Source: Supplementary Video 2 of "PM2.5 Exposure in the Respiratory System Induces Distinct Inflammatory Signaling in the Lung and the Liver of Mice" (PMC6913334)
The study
The authors put fine particulate matter (PM2.5, a diesel particulate standard) into the airways of mice and examine immune cells and gene expression in the lung and the liver 24 h and 48 h later.

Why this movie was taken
It is the PM2.5-treated lung recording; a separate movie shows control lungs given deionized distilled water. LysM-GFP mice received 200 µg PM2.5 in 25 µl by intratracheal injection. The lung of the anaesthetised, ventilated mouse was exposed by thoracotomy and imaged by two-photon microscopy at 880 nm, without flushing blood from the vessels. Green: GFP-expressing cells, labelled as neutrophils. Red: blood vessels, filled with injected 70 kDa Dextran-Texas red. Left panel: 24 h after treatment; right panel: 48 h after treatment. The two panels are separate fields. The printed clock runs from 00:00 to 10:00, taken as minutes and seconds. Scale bar 50 µm.

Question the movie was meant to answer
How many neutrophils are present in the lung at each time after PM2.5 treatment, where are they relative to the vessels, and what are their shape and movement?

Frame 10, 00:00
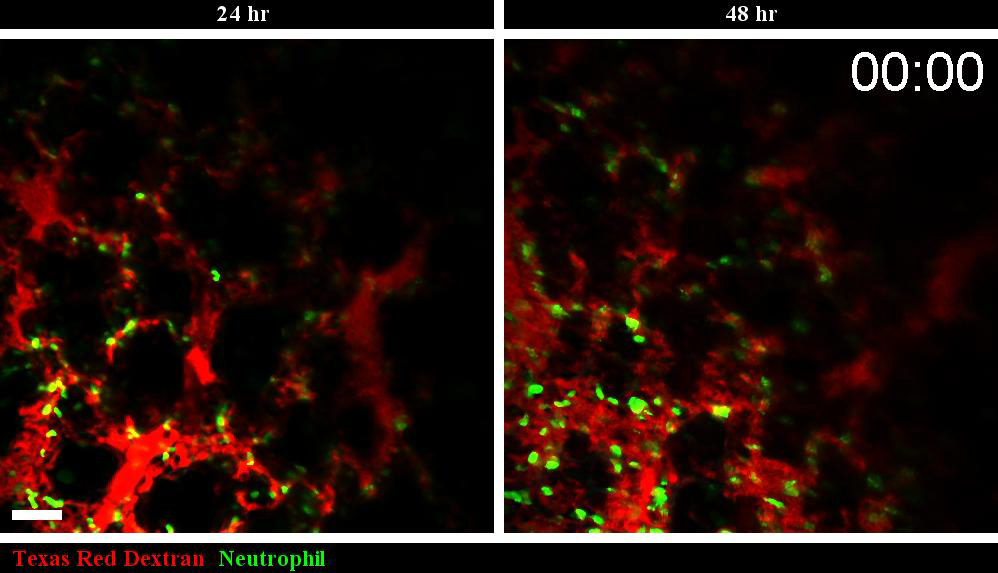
The lung here is a network of air-filled alveoli, the dark rounded spaces, wrapped in capillaries that drain into larger vessels; 70 kDa dextran marks the plasma. Even healthy lungs hold a pool of neutrophils, because these cells must deform to pass through capillaries often narrower than themselves. Inhaled particles are known to prompt macrophages and epithelium to release chemokines that retain neutrophils and can draw them into the airspaces. The experiment asks how far that has gone one and two days after PM2.5.

At 24 h, GFP-positive cells, mostly about 10 µm across, lie along the alveolar walls, many overlapping the dextran, as expected of cells held in or against capillaries. Some are elongated or bent, perhaps moulded by the vessel or crawling. Most alveolar spaces look empty, though one holds a faint, rounded GFP-positive cell, possibly an alveolar macrophage, since LysM also drives GFP in monocytes and some macrophages.

At 48 h, brighter and often larger cells or clumps crowd a dense capillary region, suggesting greater local accumulation. These are different fields, however, and signal fades toward one side in both, so counts are not directly comparable. One still cannot separate arrested cells from crawling ones, or intravascular from just extravasated.

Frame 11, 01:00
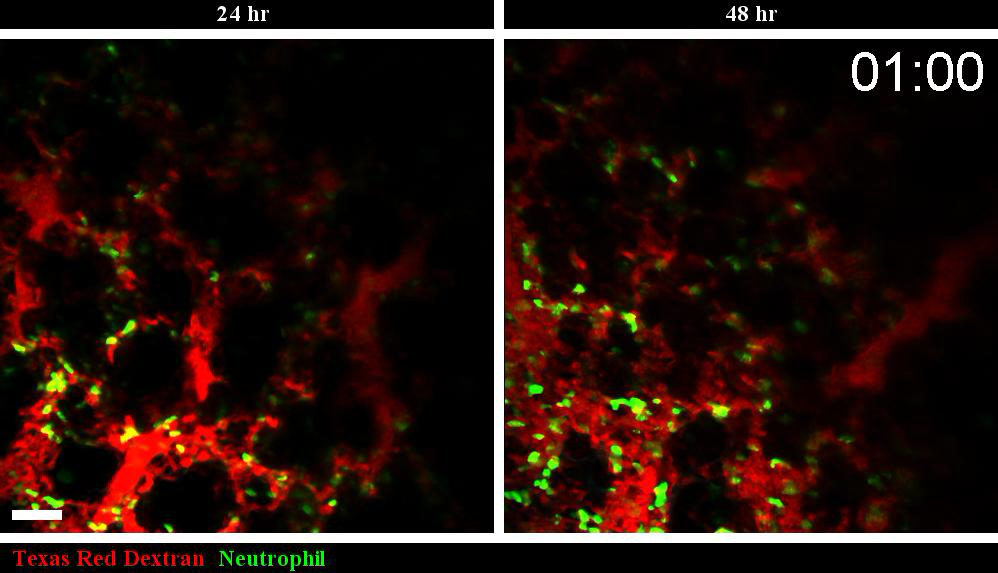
Many neutrophils are held in place over this minute while others come and go, so retention and traffic coexist in the capillary bed. About four in ten GFP-positive cells at 24 h, and six in ten at 48 h, still have a cell at the same spot a minute later. At 24 h, the two cells against one alveolar wall stay put, and the single cell beside a mid-sized vessel keeps its place but dims by about a third, as if slipping out of focus. Near the large vessel, a bright wall cell fades and GFP-positive cells appear or brighten along its branches. Known steps in lung capillaries would fit: neutrophils stop, squeeze and move on in hops. Two cells inside a small dextran-lined ring also persist; they could be in the airspace or in wall tissue cut en face.

At 48 h, cells along the dense capillary region persist, and more now form a short row and small groups there. That may be new arrest or cells crawling together, but one-minute sampling cannot link most individual tracks. In both fields some vessels also look longer or more continuous, suggesting the ventilated tissue shifted in depth, so some arrivals may simply be cells entering focus.

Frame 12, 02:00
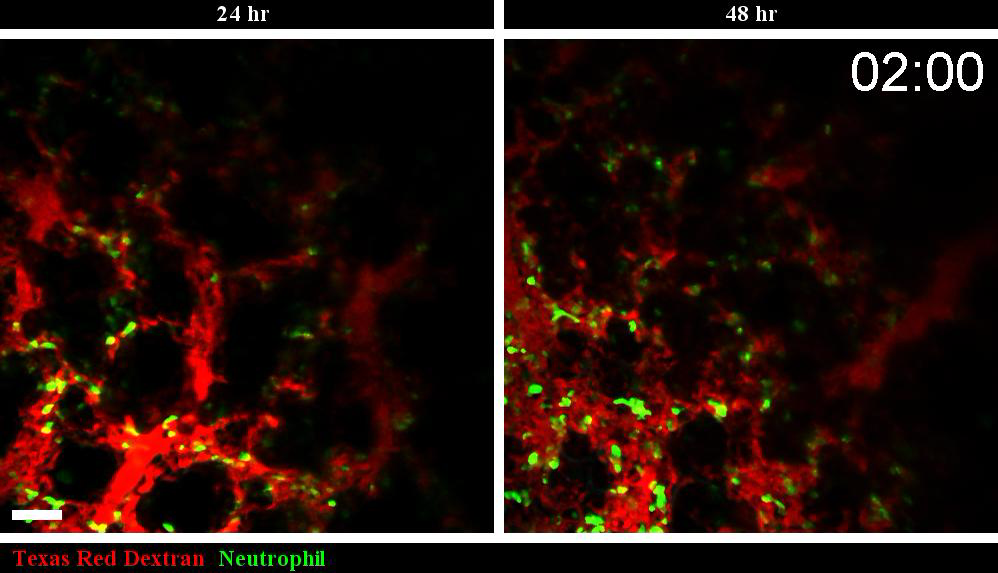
Neutrophil retention continues in both fields, but the groups are being reshaped, so the held cells are not all fixed. At 24 h, the pair on the alveolar wall and the cell beside the mid-sized vessel remain for a second minute, as does the faint, possible macrophage in its airspace. The clump in the capillary bed left of them has thinned into separate cells, the bright patch at the large vessel's shoulder has shrunk, and several small cells now line the nearby branch. Only one of the two cells in the dextran-lined ring is still evident, against its wall, so my airspace reading is weaker.

At 48 h, the row of cells has become a compact, irregular clump, while neighbouring groups persist. A GFP-positive shape with arms has appeared above it, perhaps a crawling neutrophil, a monocyte or overlapping cells. At 24 h, newly continuous capillary segments again suggest a depth shift, so some of this turnover may be focus.

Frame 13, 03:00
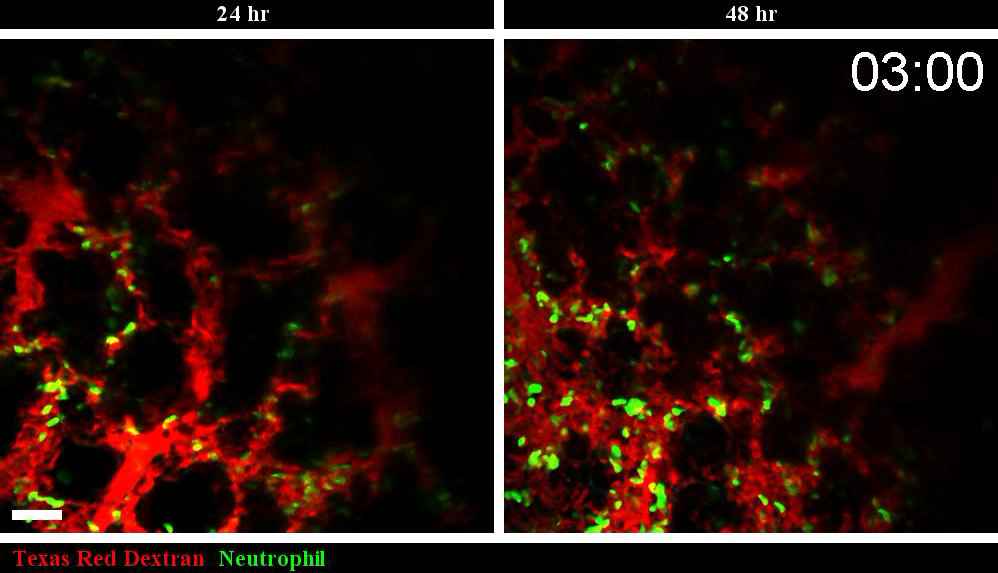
Neutrophil retention stays local and uneven: some sites hold cells for a third minute while cells nearby redistribute. At 24 h, the alveolar-wall pair and the faint possible macrophage remain, but the cell beside the mid-sized vessel has dwindled to a dim remnant without shifting sideways, more as if leaving focus than crawling away. Above the pair, GFP-positive cells that were bunched now sit almost in single file along the septum, as neutrophils squeezing through narrow capillaries might. Fewer cells line the large vessel's branch, while more dot the capillary bed beyond it. They may have moved along, but no cell can be linked across the minute. Nearby vessel segments also look broader or newly joined, so a depth shift could contribute.

At 48 h, the irregular clump persists but has loosened into rounder bodies, which favours a temporary gathering of several cells. The shape with arms has given way to a row of compact cells, making overlap more likely, although a crawling cell could have rounded up or left. A pair at an alveolar margin has brightened, by arrival or focus.

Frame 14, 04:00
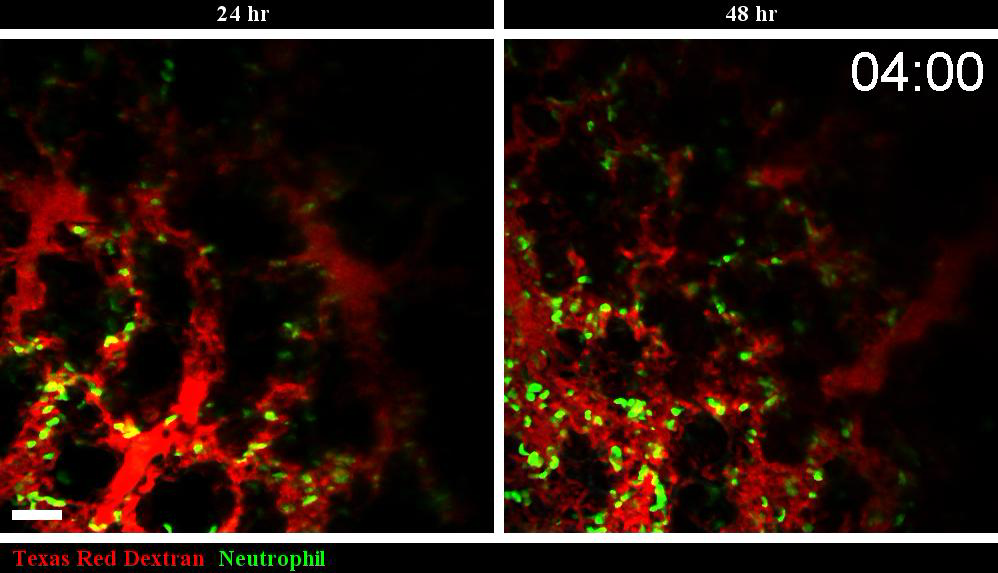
Neutrophils gather and disperse at separate sites while a held population stays put. At 24 h, the alveolar-wall pair, an elongated cell on the large vessel and the faint possible macrophage have barely moved, which supports firm retention. Meanwhile the patch at the large vessel's shoulder has grown into a tight cluster of probably two or three cells, reversing its earlier shrinkage, and bright round and elongated cells now lie along the branch beyond it. The single file along the septum has thinned, as expected if some of its cells moved on. Still, the large vessel now joins a neighbouring segment and another vessel looks longer, so a change in depth could account for some arrivals and losses.

At 48 h, the irregular clump persists and the cells to its left form a denser group, some curved as if crawling or moulded by capillaries. The pair at the alveolar margin has come apart: one cell has gone from its place, while the other stays and is as bright as before. So one neutrophil of the pair is held longer than its neighbour. No cell is clearly seen crossing into an airspace.

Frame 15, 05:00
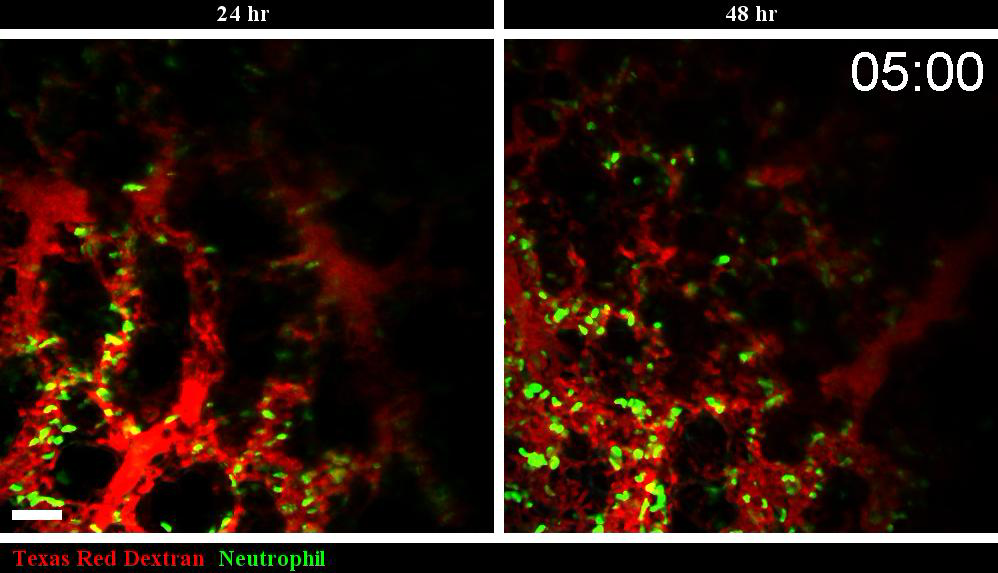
Neutrophil retention along the septum at 24 h is building again. The alveolar-wall pair holds, and GFP-positive cells now line the wall above and below it, reversing the thinning a minute ago. This would fit cells stalling in successive capillary segments, but the septum's dextran network also looks broader and more continuous, so a deeper plane could reveal cells already there. The cluster at the large vessel's shoulder has shrunk to about one or two cells, while the elongated cell on that vessel stays, so neighbouring cells differ in how long they are held. The adjoining capillary bed's file has become a looser group, and an elongated cell has appeared beside an upstream or downstream vessel, origin unseen.

At 48 h, the irregular clump persists. The curved cells below and to its left now form a more compact mass, which suggests local gathering, though overlap cannot be excluded. No cell is clearly caught leaving the vessels.

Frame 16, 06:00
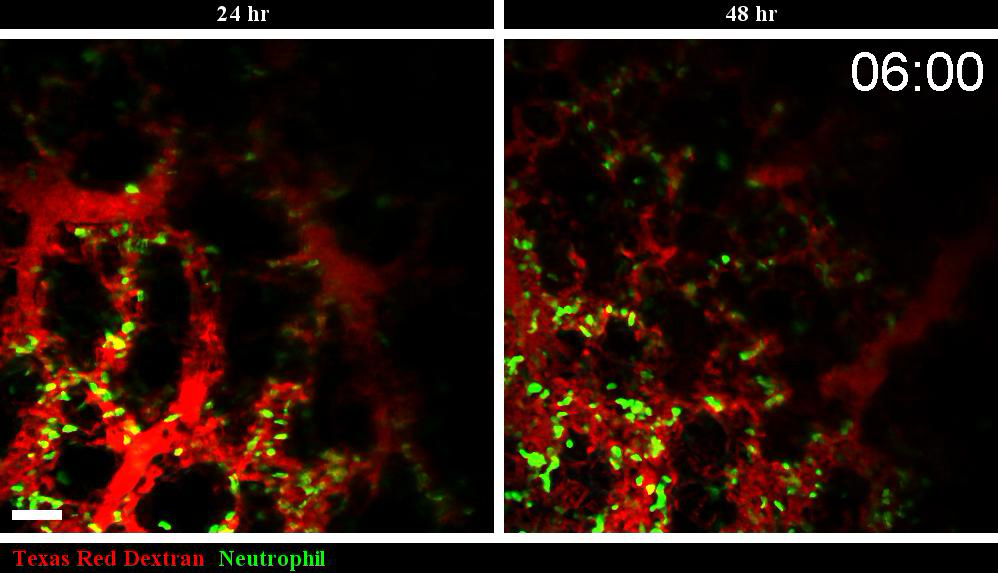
A firmly held set of neutrophils persists at 24 h while positions around it fill and empty, as expected if each cell stalls for its own length of time. The alveolar-wall pair, its neighbour above and the elongated cell on the large vessel keep their places. So does the airspace cell, which has grown sharper and brighter, as if the focal plane were nearing it. In the capillary bed across the large vessel, at least two cells stay put while others appear beside them. The largest change is in the upper vessel: its two separate dextran-filled stretches now form one continuous trunk, with newly bright cells along the wall beneath it. A trunk this wide more likely came into the plane by a depth shift than opened in a minute, which probably explains much of that apparent gain.

At 48 h, the central clump persists. The mass to the left becomes more elongated and branched, suggesting crawling, overlap or moulding, while the dense column nearby thins. A compact, bright GFP-positive cell now lies inside a small dark alveolar space where none was seen a minute ago. It may be an airspace neutrophil, or a cell on alveolar wall just above or below the plane; no crossing was caught.

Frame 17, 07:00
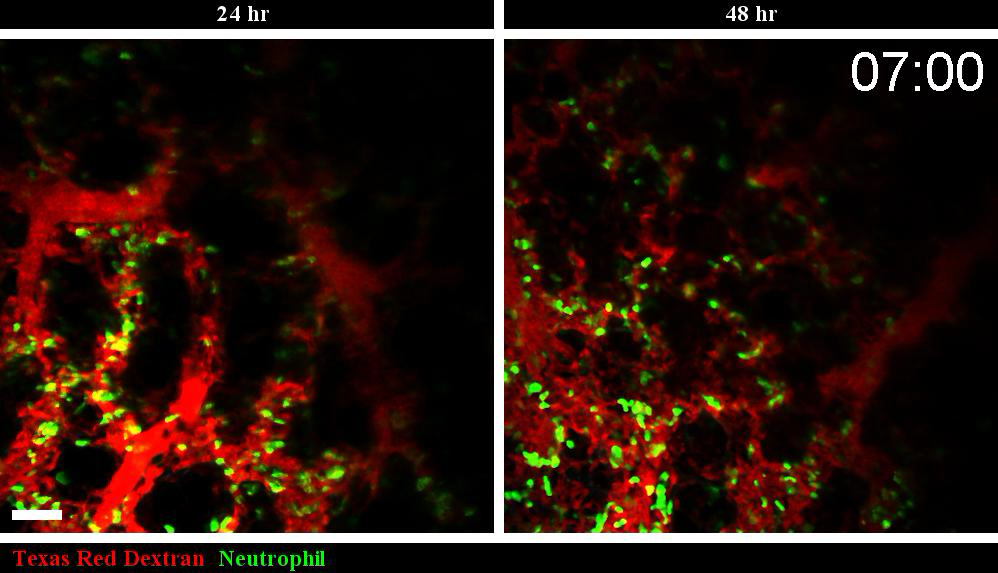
Neutrophils keep redistributing around sites that hold cells for minutes. At 24 h, the alveolar-wall pair and the elongated cell on the large vessel remain, as does the airspace cell, still brightening in place. In the capillary bed to their left, previously separate cells now form a tight cluster, probably by stalling in adjoining segments. Across the large vessel, the column of elongated cells has loosened, and several compact cells now sit in a row along the neighbouring alveolar margin. They could be passing singly through narrow capillaries, but their origin is unseen. Where the alveolus's far wall has lost dextran, GFP-positive cells sit in the gap, so neutrophils may be plugging that capillary and displacing plasma. The upper trunk and the dextran pattern elsewhere barely change, so a large depth shift is unlikely this minute. The bright cell on the upper vessel has dimmed.

At 48 h, the central clump persists, but the branched mass to its left has broken into smaller bodies, which favours several cells over one large crawling cell. The column below fills again, so its thinning was temporary. The compact cell in the dark alveolar space has not moved.

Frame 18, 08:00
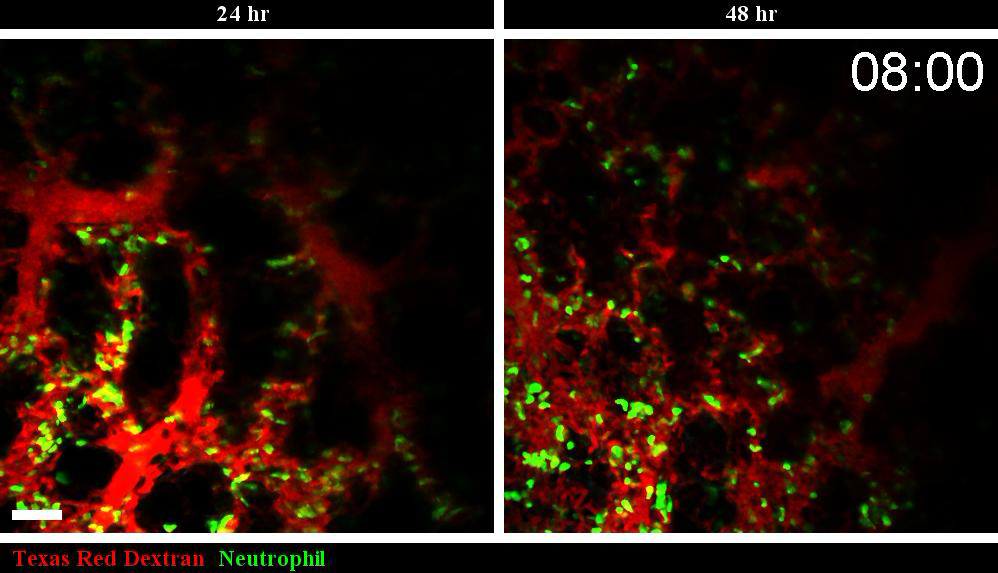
Neutrophil retention at 24 h is concentrating at the lower end of the septum between the two large alveoli. A small group there has become a broad GFP-positive cluster, probably several touching cells, with elongated and rounded cells packed just above it, while the upper septum has lost much of its file. Cells moving down the septum and stalling would fit, but no track links them. The tight cluster in the neighbouring capillary bed has opened into a larger, looser group, so it was several cells. Across the large vessel, the row of compact cells has given way to a few elongated ones, and a thin GFP-positive process reaches past the dextran into a small dark airspace, suggesting crawling along or through the wall, or moulding by a capillary without plasma. The elongated cell on the large vessel and the airspace cell stay put.

At 48 h, the central clump persists, and the pieces to its left have regathered into a compact mass, while the elongated group at the lower edge has largely gone. The compact cell in the dark alveolar space holds, and a second bright cell has appeared in the dark region below it. Vessel dextran has dimmed slightly, continuing a slow fall, without a change in vessel pattern.

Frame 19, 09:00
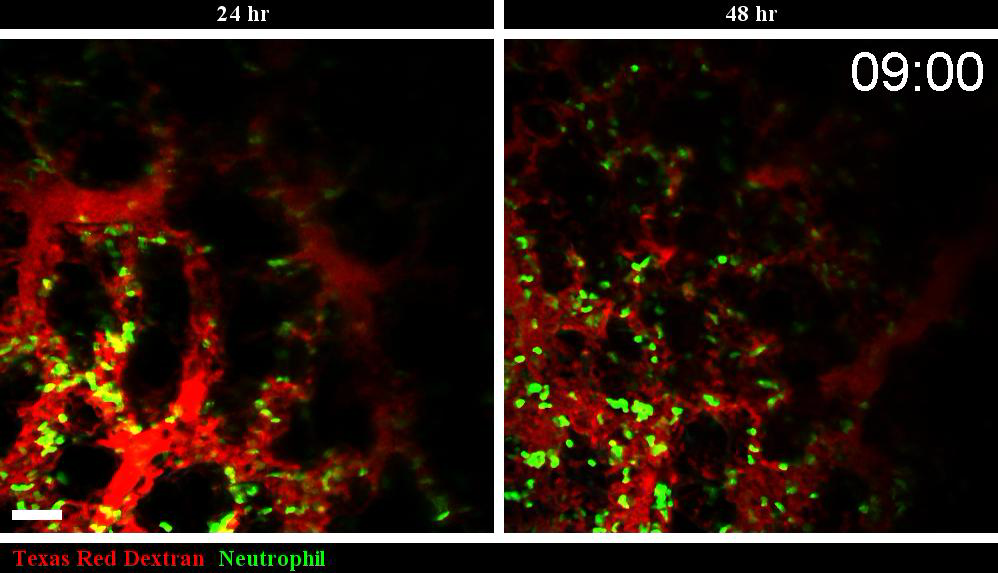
Neutrophils in the 24 h lung keep regrouping within the capillary bed. At the lower end of the septum between the two large alveoli, the broad cluster has drawn out and now nearly joins a chain of GFP-positive cells along the adjoining septum. Just above it, cells have gathered higher up and left the stretch between largely empty, so the accumulation does not simply move down the septum. The loose group in the neighbouring capillary bed has closed into a compact clump again; repeated opening and closing suggests short stalls in adjoining segments rather than lasting adhesion between cells. Across the large vessel, elongated or branched cells have become shorter and rounder, as crawling cells might on stopping, although tilt or depth could do the same. The faint airspace cell still has not moved.

At 48 h, the central clump and the mass to its left persist, while the group above that mass has thinned. A bright pair has appeared beside a vessel whose dextran outline also changed, so focus may explain it.

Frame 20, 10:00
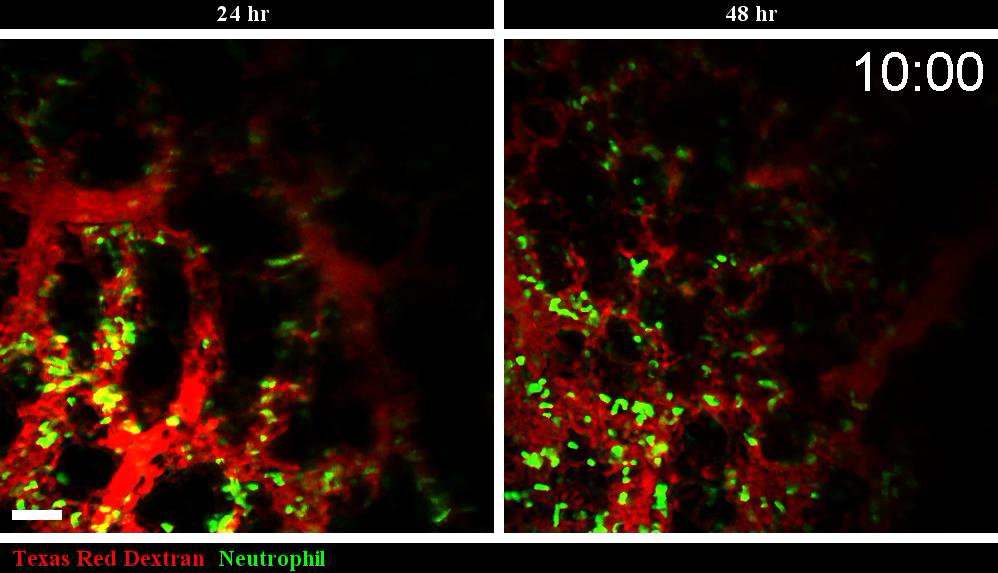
Neutrophils in the 24 h lung are still being held and rearranged in the alveolar capillaries as the movie ends. On the septum between the two large alveoli, the compact upper group has spread into many small rounded cells, while the chain at its lower end has drawn into a tight cluster overlapping dextran. Cells stalling and releasing in adjoining capillary segments would fit; the septum's dextran broadens only slightly, so focus probably explains a smaller part of this change. Across the large vessel, cells at the alveolus's far wall now form an irregular cluster that spreads into a small dextran-poor space, where a separate rounded cell also lies. The GFP-positive streak beside the broad, dimmer vessel has lengthened to nearly 40 µm, suggesting a stretched cell or several end to end. The airspace cell remains in place but is now far from faint, so the plane has probably moved toward it.

At 48 h, the central clump persists, and scattered cells above the left-hand mass now form a bright curved group, again by gathering or focus. Two compact cells stay in dark alveolar spaces. Across the ten minutes, both fields show retention with local turnover, and a few GFP-positive cells outside dextran-filled vessels, but no crossing of a wall was caught.

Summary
Lung neutrophils share capillaries mostly narrower than 5 µm with flowing plasma and must deform to pass (PMC12126238), so even a healthy lung holds a pool of them. Diesel particles can make alveolar macrophages release the chemokine CXCL1 (PMC7767360), which could increase this retention.

At 24 h after PM2.5, GFP-positive cells lay scattered along alveolar walls at 00:00. They formed a file on the septum between two large alveoli by 03:00, lined more of it by 05:00, and formed dense clusters there from 08:00 to 10:00. From 07:00, cells also collected at the far wall of an alveolus across the large vessel. Some cells held their places for minutes while neighbouring groups opened and closed, as expected if each cell stalls for its own length of time.

At 48 h, bright cells already crowded a dense capillary region at 00:00 and increased until about 04:00. A central clump persisted to 10:00 while groups around it broke up and regathered.

At 24 h the dextran pattern changed strongly until 06:00, when the upper vessel became continuous, and little afterwards. An airspace cell brightened nearly fivefold almost without moving. Depth shifts therefore probably explain many early arrivals and losses, and fewer late ones.

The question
The movie answers this partly. Roughly 60 GFP-positive cells or clumps can be picked out at 24 h at 00:00 and 105 at 10:00; at 48 h, about 75 rise to 115. The gap between the fields narrows, so a ranking by time after treatment is not secure. Most cells (75–94%) lie on or beside dextran-filled vessels, chiefly along alveolar walls. A few lie in dextran-poor alveolar spaces: one at 24 h from the start, and two compact cells at 48 h from 06:00 and 08:00. No crossing was caught, and inside and just outside a capillary cannot be separated. Shapes range from round to elongated or curved, and clumps are common. About 40–65% of cells have a cell at the same spot a minute later, so retention coexists with turnover, but minute-spaced frames give few tracks and no speeds.

The control movie does not show fewer cells. Its 48 h field rises from about 90 to 145, also with clumps and cells in dark spaces, and its 24 h field starts near 80 before fading, probably out of focus. With one field per condition, these movies alone do not show that PM2.5 raised neutrophil number.

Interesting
1. GFP area on the 24 h septum grows about fivefold from 00:00 to 10:00. Much of this fits deeper tissue entering focus, yet GFP within the same vascular area still rises by about a fifth after 06:00, when dextran is steady. The 48 h control field also gains cells, so surgery, ventilation or laser exposure could recruit them without particles. My confidence is high in the increase but low in its cause. Drift-corrected z-stacks and varied laser power would test it.

2. The central clump at 48 h lasts ten minutes at nearly constant size while nearby groups turn over. In the 48 h PM2.5 field about 60% of cells keep their place per minute, against nearly 80% in the 48 h control. The clump might mark an adhesive endothelial patch, a blocked capillary or a particle deposit, and the faster turnover might be a particle effect or a difference between fields. Persistence is fairly certain, causes are guesses. Flowing beads, integrin or CXCR2 blockade, and particle mapping in several mice would help.

3. Some cells sit nearly still in alveolar spaces. The one at 24 h may be a sessile alveolar macrophage, because macrophages are labelled more weakly than neutrophils in LysM-GFP mice (PMC7843704). Yet it sharpens to about 10 µm and brightens, so it could be a neutrophil seen out of focus. At 48 h a stationary body shows signal in both the dextran and GFP channels throughout, as an autofluorescent or particle-laden macrophage might. My confidence is low. Airway-delivered anti-Siglec-F, intravenous anti-Ly6G and spectral imaging would identify them.

